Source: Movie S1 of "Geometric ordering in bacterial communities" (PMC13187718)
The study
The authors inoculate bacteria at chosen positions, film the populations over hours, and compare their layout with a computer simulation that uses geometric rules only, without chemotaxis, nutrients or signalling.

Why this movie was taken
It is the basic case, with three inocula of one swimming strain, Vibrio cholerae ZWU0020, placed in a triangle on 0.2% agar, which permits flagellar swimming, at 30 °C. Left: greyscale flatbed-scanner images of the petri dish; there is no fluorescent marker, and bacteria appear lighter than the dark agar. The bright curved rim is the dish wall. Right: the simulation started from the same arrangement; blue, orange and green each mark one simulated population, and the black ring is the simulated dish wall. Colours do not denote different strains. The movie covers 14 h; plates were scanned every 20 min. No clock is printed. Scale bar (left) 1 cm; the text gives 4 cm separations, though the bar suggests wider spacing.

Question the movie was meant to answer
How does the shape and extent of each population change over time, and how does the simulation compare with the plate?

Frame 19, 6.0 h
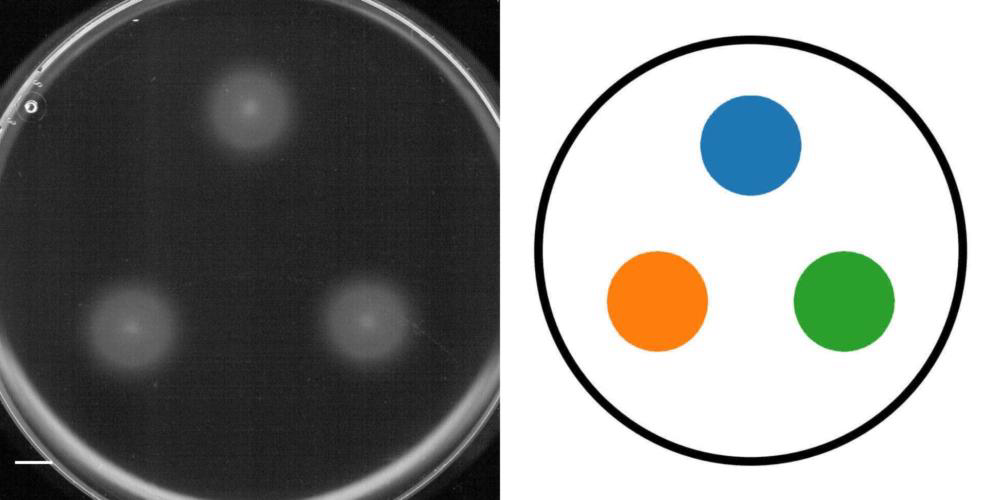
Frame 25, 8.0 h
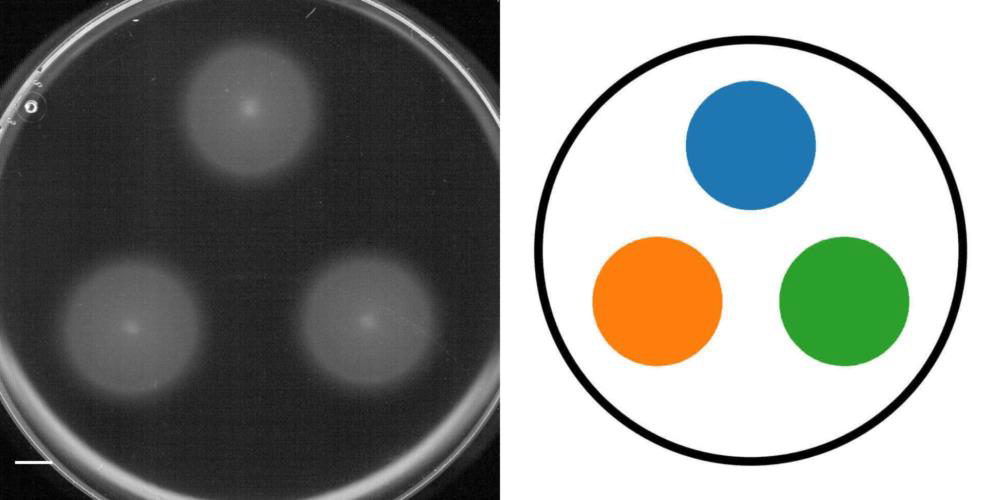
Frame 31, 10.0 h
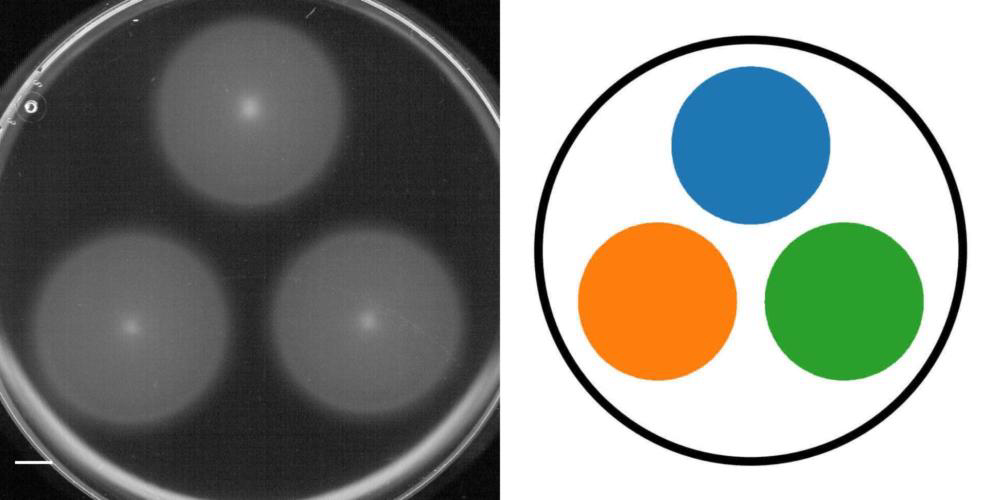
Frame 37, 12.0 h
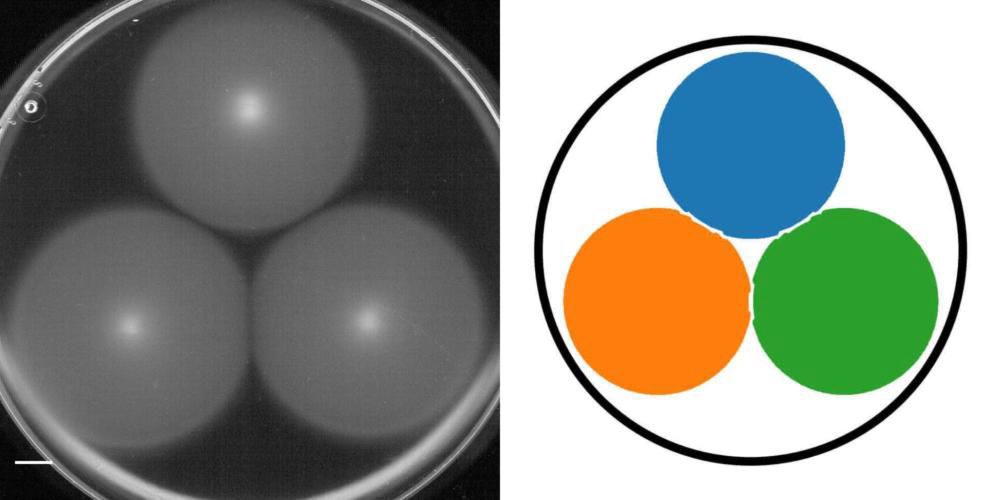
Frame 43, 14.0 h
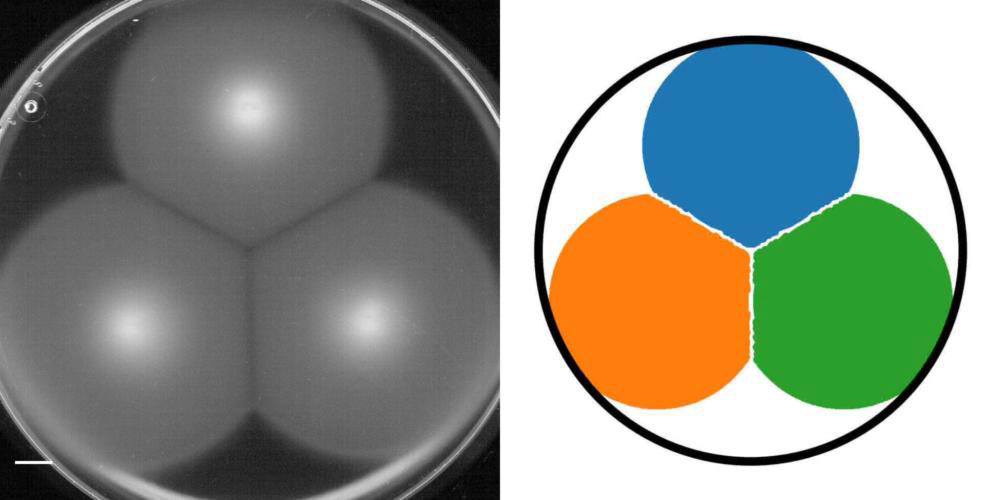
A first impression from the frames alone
Clonal siblings leave a partly filled seam that stops filling. Seen: where fronts meet, a dim line first fills to about 70 to 75% of neighbouring brightness by 13 h, by the earlier measurements, and then stays a shallow dip to 14 h while free edges keep advancing. Known: cells that kept swimming freely and growing should erase such a dip, and siblings should share immunity to each other's toxins. Inference: growth and net movement are both curtailed at the seam. Mutual nutrient depletion with loss of the attractant gradient is the simplest reading, but a secreted signal, acidification or compressed agar would look similar. The geometric model reproduces the line because stopping is one of its rules, so it does not identify the cause.

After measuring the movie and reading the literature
Sibling bacterial populations meet at a lasting seam
Where three swimming populations of one cholera strain meet on one plate, the lines between them fill quickly to about 70-77% of the neighbouring brightness and then only very slowly, a lasting low-density boundary that the paper already reports and whose cause is untested.

Three populations of one swimming Vibrio cholerae strain spread and meet after about 11.5 h. The first reader saw a dim line that fills part of the way and stops. No experiment in this material tests its cause, and the word 'stops' is too strong. Between 13 and 14 h, 2 of 3 seams still gain on their surroundings, by about 1.3 and 1.7 grey levels per hour; the third does not measurably.

The rest holds in 3 of 3 seams on this one plate. Each fills quickly, from 0.31-0.61 of neighbouring brightness at 11.7 h to 0.72-0.77 at 13 h, then slows sharply, reaching only 0.73-0.79 at 14 h. The seams stay in place without clear widening, while free edges keep advancing. The dip is not two overlapping front tails: at 14 h each seam is 0.38-0.40 of the sum of two free fronts at the same distances, and below even one alone. Each population does less at the seam than it would have done unopposed.

The reader reasoned that free swimming and growth should erase the dip. A simple growth-and-spreading model shows this need not happen within 2 h. If a nutrient diffuses towards both fronts, or if cells release a diffusing inhibitor, a partly filled seam remains, without contact rule or chemotaxis. These models do not settle the cause. The two give similar depths, and no run matched seam depth, seam width and front width together; modelled seams are mostly too wide. Shared depletion is my first choice at about 45%, an inhibitor about 30%. Published work on other species tends to argue against nutrient.

In Movie 3, two other species on 0.2% agar close their gap. That speaks against an optical artefact and weakly against compressed agar, but it is one contact between different species. Movie 2 shows non-motile pellicles and is no test.

The source paper already reports the essentials: a low-density linear boundary, arrest on contact, little apparent mixing and continuing free edges. Stills of five other plates show dark seams at 21-24 h, although brightness there was not measured. It gives no filling curve or test of cause. Outside it, the closest paper opened describes low-density borders between clonal swimming colonies of E. coli and six other bacteria.

So the seam is real but ordinary. What is left as new is small: its level, its time course, the shortfall against free fronts and the slow continued filling. Marked clones, nutrient add-back and longer measurement would decide the cause.

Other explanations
1. Secreted self-inhibitor or acid, about 30%. For: argued in E. coli and Bradyrhizobium; fits as well as nutrient in the model. Against: no wide empty zone; nothing specific to it in the movie.

2. Motility loss in dense or starved cells as the main cause, about 10%; it may accompany either cause above. For: seam does not clearly widen; seams persist at 21-24 h on other plates. Against: models with constant motility also keep a dip for 2 h, and 2 of 3 seams still fill, so the seam is not frozen.

3. Compressed agar, about 7%. For: proposed for P. putida. Against, weakly: another pair on 0.2% agar closes its gap, but species and front shape differ.

4. Loss of attractant gradient as main cause, about 5%. One uncalibrated chemotactic run gave a ridge, not a dip. Weak evidence.

5. Overlap of two unhindered front tails: excluded in 3 of 3 seams.

6. Optical or display artefact: very unlikely.

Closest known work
Nearest: PMC13187718 (source, opened): the same seam in the same experiment. Left as new: only its level, time course, shortfall against free fronts, and slow continued filling in 2 of 3 seams.

Nearest outside it: PMC10978900 (opened, passages): low-density, not cell-free borders between clonal swimming colonies of four E. coli strains and six other bacteria; argues for a diffusible inhibitor. V. cholerae is not among the species named in the passages read.

PMC5025637 (opened, passages): clonal P. putida colonies halt before contact; compressed-medium model.

PMC12114501 (opened, passages): H. pylori gaps independent of nutrient, agar percentage and chemotaxis, dependent on quorum sensing; cites Sekowska et al. 2009 for the nutrient explanation, which I could not find or open.

PMC11896636 (opened, passages): Bradyrhizobium isogenic swim colonies; diffusible antagonist.

PMC7824750 (abstract only): Marinobacter sibling colonies; loss of motility.

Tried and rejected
- 'Filling stops': rejected for 2 of 3 seams.
- My own earlier claim that seam and lawn brighten in parallel: supported in 1 of 3 seams only.
- Sum of two free fronts: rejected in 3 of 3.
- Telling nutrient from inhibitor by model: failed; both give similar depth and width, and neither matches all three measurements together.
- Dip width as a bound on cell diffusion: abandoned, scatter and scale too uncertain.
- Movie 3 as a repeat: rejected, different species.
- Chemotactic simulation: one uncalibrated run, a ridge.
- Searches with no useful hit: V. cholerae swim boundaries, Sekowska 2009.

